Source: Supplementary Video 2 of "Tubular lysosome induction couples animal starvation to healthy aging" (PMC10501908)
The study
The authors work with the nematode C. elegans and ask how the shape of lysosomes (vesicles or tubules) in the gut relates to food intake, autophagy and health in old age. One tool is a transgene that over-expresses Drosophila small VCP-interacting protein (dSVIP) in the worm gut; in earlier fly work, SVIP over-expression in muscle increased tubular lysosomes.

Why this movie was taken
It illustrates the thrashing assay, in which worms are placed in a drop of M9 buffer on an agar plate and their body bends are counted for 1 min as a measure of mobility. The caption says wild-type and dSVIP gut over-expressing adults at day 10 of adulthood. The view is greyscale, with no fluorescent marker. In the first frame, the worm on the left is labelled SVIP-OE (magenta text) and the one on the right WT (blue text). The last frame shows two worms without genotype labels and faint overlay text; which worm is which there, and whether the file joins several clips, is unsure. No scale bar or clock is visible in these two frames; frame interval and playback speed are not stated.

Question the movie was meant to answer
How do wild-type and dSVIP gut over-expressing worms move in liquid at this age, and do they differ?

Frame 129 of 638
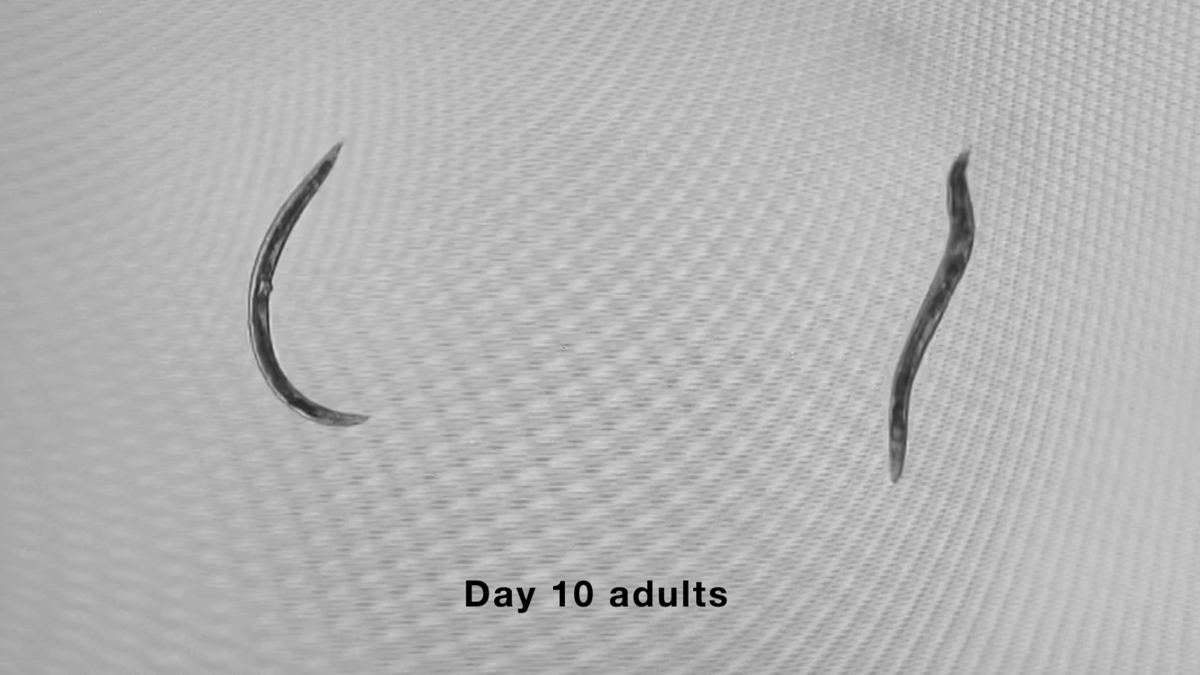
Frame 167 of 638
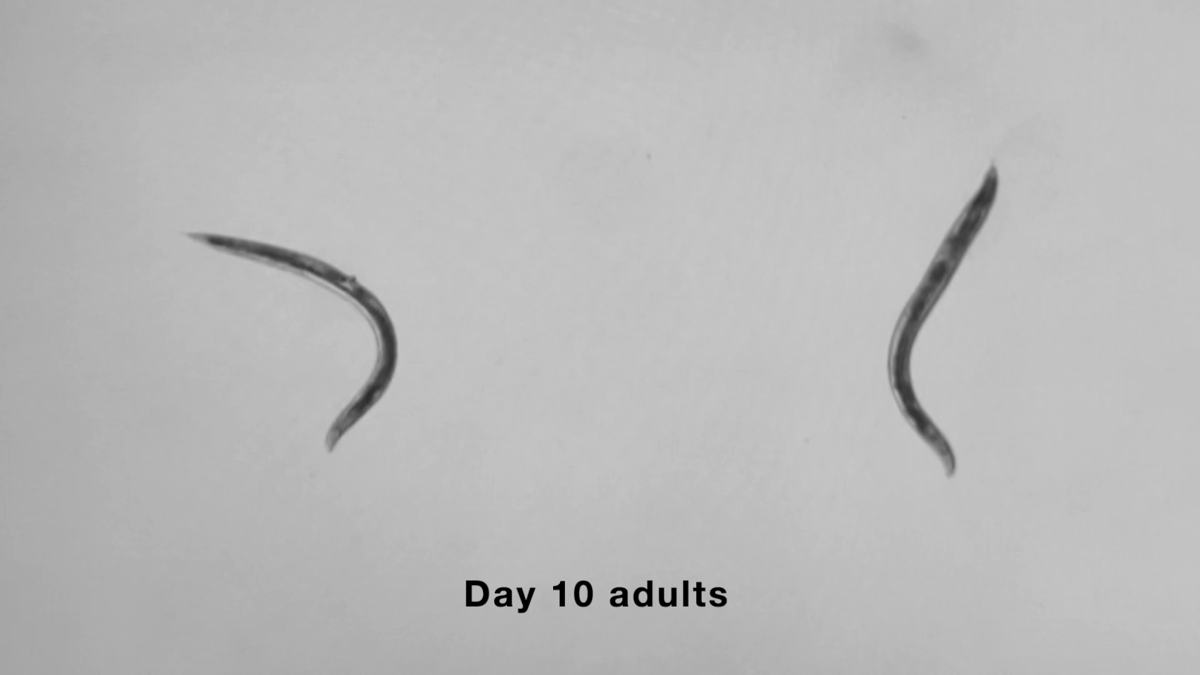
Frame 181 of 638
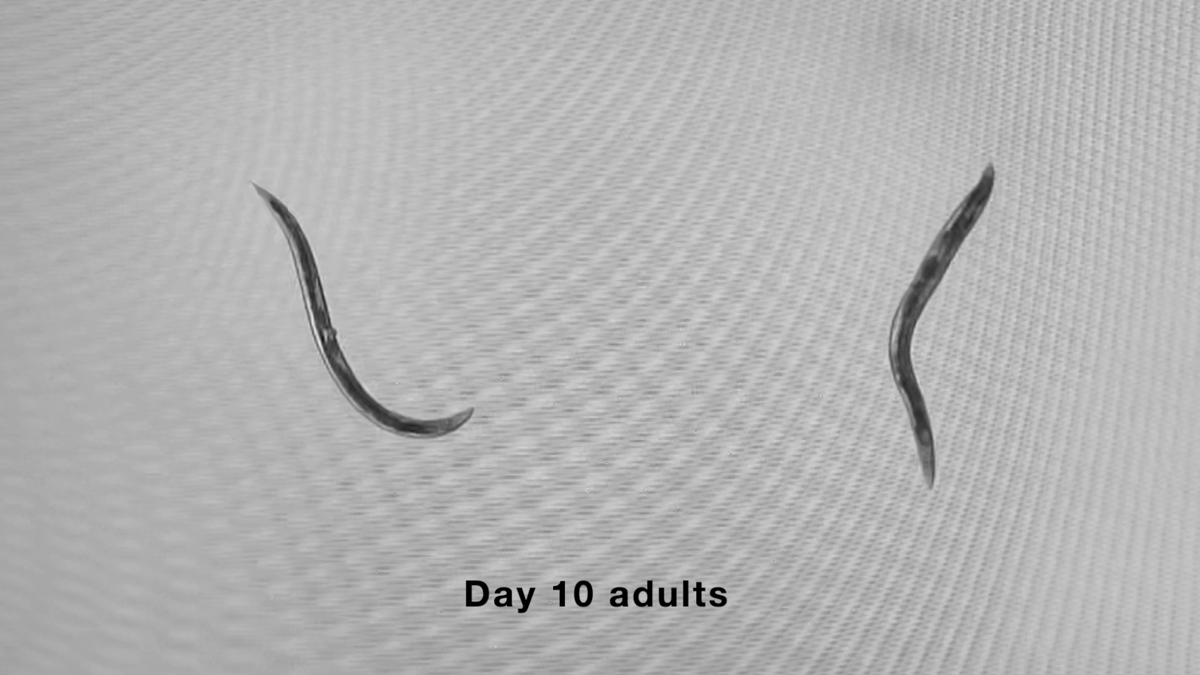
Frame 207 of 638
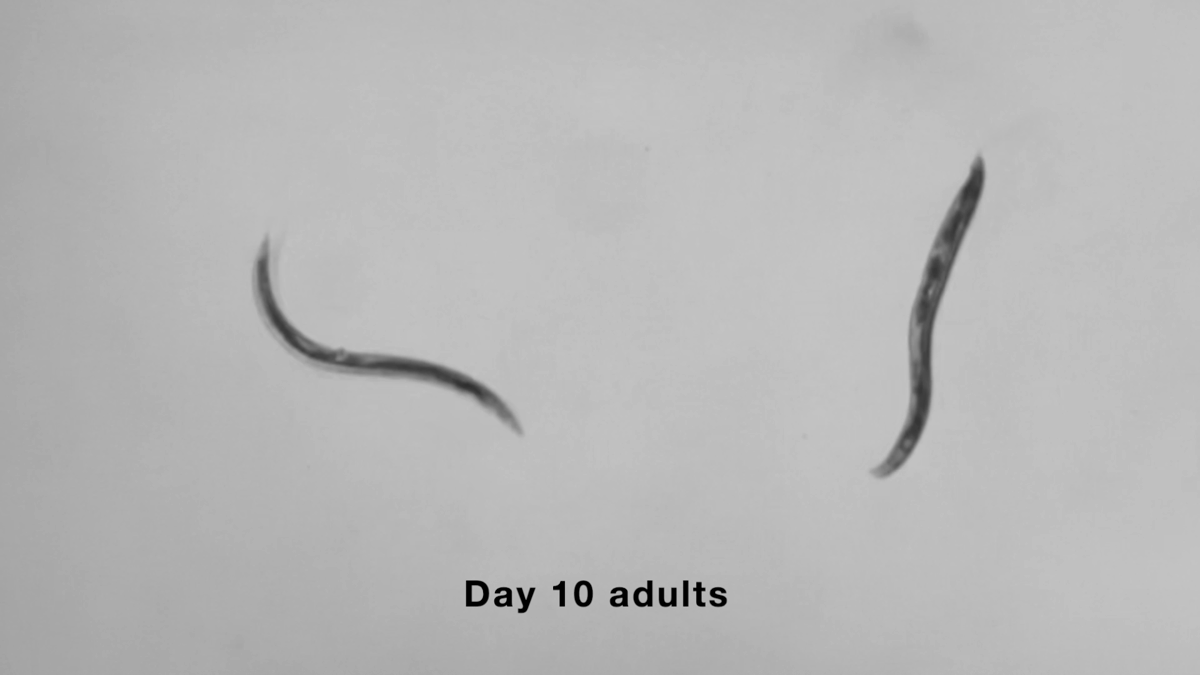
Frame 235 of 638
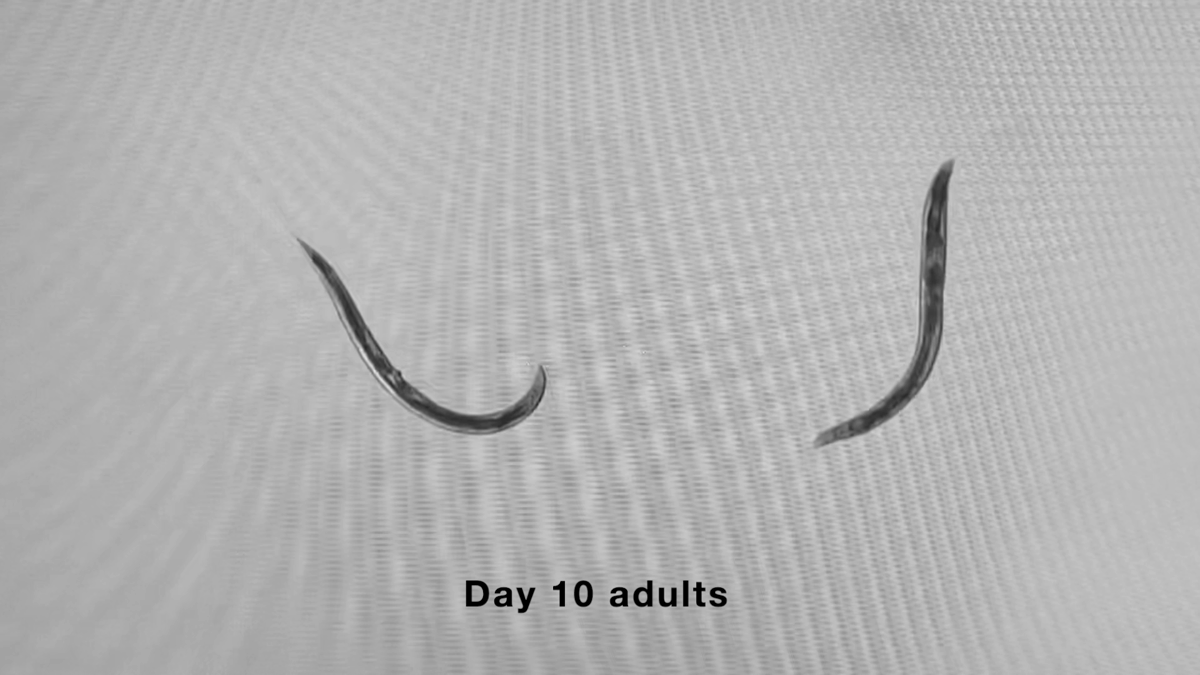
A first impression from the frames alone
Stroke period is set almost entirely by how long the ventral bend lasts; the dorsal half-stroke stays nearly constant. Seen: dorsal half-strokes stay within about 12-24 frames, while ventral ones range from about 7 to 62, so cycle length varies about fourfold mainly on one side. During the long ventral Cs the head slowly straightens while the tail curls further, then the front half swings out within a few frames. Fast shallow strokes near 518-537 also switch sides, so a fixed curvature threshold does not fit. Established: dorsal and ventral muscles are driven by different motor neuron classes and alternation uses reciprocal GABA inhibition. Inference: the pathway that ends ventral contraction may be variable in this aged worm while the dorsal one stays reliable. Dorsal bends were briefly the longer ones near 537-573, so this is a shifting state and not a fixed lesion.

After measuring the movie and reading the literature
One old worm's swim rhythm varies belly-side
In one 10-day-old swimming worm, all 13 back-side bends lasted 11-25 frames while 6 of 13 belly-side bends were long and deep (30-62 frames); a second worm showed this only in part of its movie, and the cause is untested.

Two tests this idea needs could not be run: a population of vulva-scored aged swimmers, and muscle or motor neuron imaging. The one available repeat, the day 7 movie, came out mixed. The result therefore concerns one worm.

A swimming worm alternates belly-side (ventral) and back-side (dorsal) bends. The reader proposed that in the day 10 gut SVIP over-expressing worm the dorsal half keeps time while the ventral half sets cycle length. I traced the midline and signed its curvature by the vulva, which marks the belly.

In that worm the observation holds. All 13 mid-body dorsal half-strokes last 11-25 frames (CV 0.25); 13 ventral ones last 6-62 (CV 0.76), six of them 30 frames or more. Ventral duration carries 90% of cycle variance. An accidental control helps: at frames 279-287 the worm rolls half a turn, and the long bends then face the other side of the image but still the vulva side. Drop shape or camera effects cannot easily do that, and no repeated frames were found after the fade.

The wording needs narrowing. Ventral bends exceed dorsal ones in only 7 of 13 cycles. Duration follows depth on both sides (rho 0.98 and 0.96). Long ventral bends are larger bends, starting at the front and travelling back, one closing head to tail.

This resembles the ventrally biased coils of crawling worms, a head-curvature pulse added to the body wave (PMC5030097), and ageing swimmers show more curling and one-sidedness (PMC4102393). My preferred reading, inferred and about 50%, is that turn-like ventral curls are inserted into a regular rhythm. Against it being the whole story, the seven other ventral strokes still vary more than dorsal ones (CV about 0.49, hand arithmetic). The reader's reading, an unreliable stop signal, stays open (about 25%); movement alone cannot separate late stopping from extra drive.

In the day 7 movie the SVIP-OE worm matches only in selected windows (ventral CV 1.06, dorsal 0.24). Over its whole track, half-strokes longer than 28 frames number four ventral and four dorsal. The day 7 wild type has long deep bends on both sides, with a tentative vulva reading. Nothing here ties the pattern to dSVIP or age.

The source passages read and Fig. 6 report only thrashes per minute; Figs 5, 7 and 8 were not opened. Decisive test: many vulva-scored aged swimmers, asking whether dorsal time stays fixed once deep curls are set aside, with muscle calcium imaging.

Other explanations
1. First reader's: unreliable ending of ventral contraction, reliable dorsal ending (about 25%). For: slow ramp then quick release; dorsal time stable; short ventral strokes also vary. Against or missing: needs muscle or motor neuron signals, absent here; late stopping and added drive give the same trace.
2. Slow wandering of dorsoventral bias in a relaxation oscillator (about 15%). For: ventral bends are shorter and shallower than dorsal ones in fast epochs; the dorsal bend after a long ventral one tends to be shorter (rho -0.58, P=0.048); the day 7 worms go long on either side. Against: preceding dorsal bends do not shorten (r=+0.35).
3. Chance run in one worm, no general ventral rule (about 10%). For: 4 against 4 in the day 7 SVIP-OE track. Against: P of 0.0006-0.001 within the day 10 worm.
4. Environment or camera geometry (negligible). Against: the long side flips in the image with the roll and stays with the vulva.
5. Variable playback (negligible): dorsal strokes keep time; no duplicates after the fade.
6. Vulva misread in the day 10 worm (under 3%): the bump is clear in raw frames around the roll. In day 7 worms the side is less sure, above all in WT.
Effect of age or dSVIP: cannot be tested with one worm per genotype and age.

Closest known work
Nearest: PMC5030097 (opened, passages; abstract): spontaneous large coils in crawling worms fall in two ventrally biased classes, omega and delta turns; a head-curvature pulse added to the body wave. Same: deep, ventral, travelling. Left as new: in one swimming day 10 worm, cycle length is set mainly by ventral half-stroke time.
PMC4102393 CeleST (opened, passages): Asymmetry and Curling increase with age in swimming wild type. Differs: mean curvature per stroke by clockwise sign, absolute value for groups; not ventral against dorsal, not duration.
PMC8560089 (opened, passages): relaxation oscillator with threshold switching; bending slower than straightening. Differs: asymmetry is bending against unbending, with symmetric dorsal and ventral thresholds.
PMC3614513 (opened, passages): tyramine-SER-2 inhibits ventral GABA neurons and deepens ventral omega turns; DD manipulation steers bends to one side. Differs: escape and optogenetics on agar.
PMC7884385 (search abstract only): spasm-like curling with age after neuronal bcat-1 knockdown. PMC12393025 (abstract only): tracker with user-marked dorsal and ventral sides.

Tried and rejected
Fixed image-side explanation: rejected, the roll moves long bends to the other image side but not off the vulva side. Playback artefact: rejected. Simple bias trade-off: ventral-dorsal r=+0.35, though the next dorsal bend is weakly shorter. Automatic vulva scoring lost contrast after the roll and was replaced by inspection. The first day 7 tracking run returned nothing and was rerun. Day 7 windows were chosen after seeing the trace; the whole-track result is less favourable and is reported. Day 10 WT: no visible vulva and one held bend. Day 7 WT: vulva side tentative, reverse-wave stretches left out. Not possible here: many vulva-scored worms, and calcium imaging.

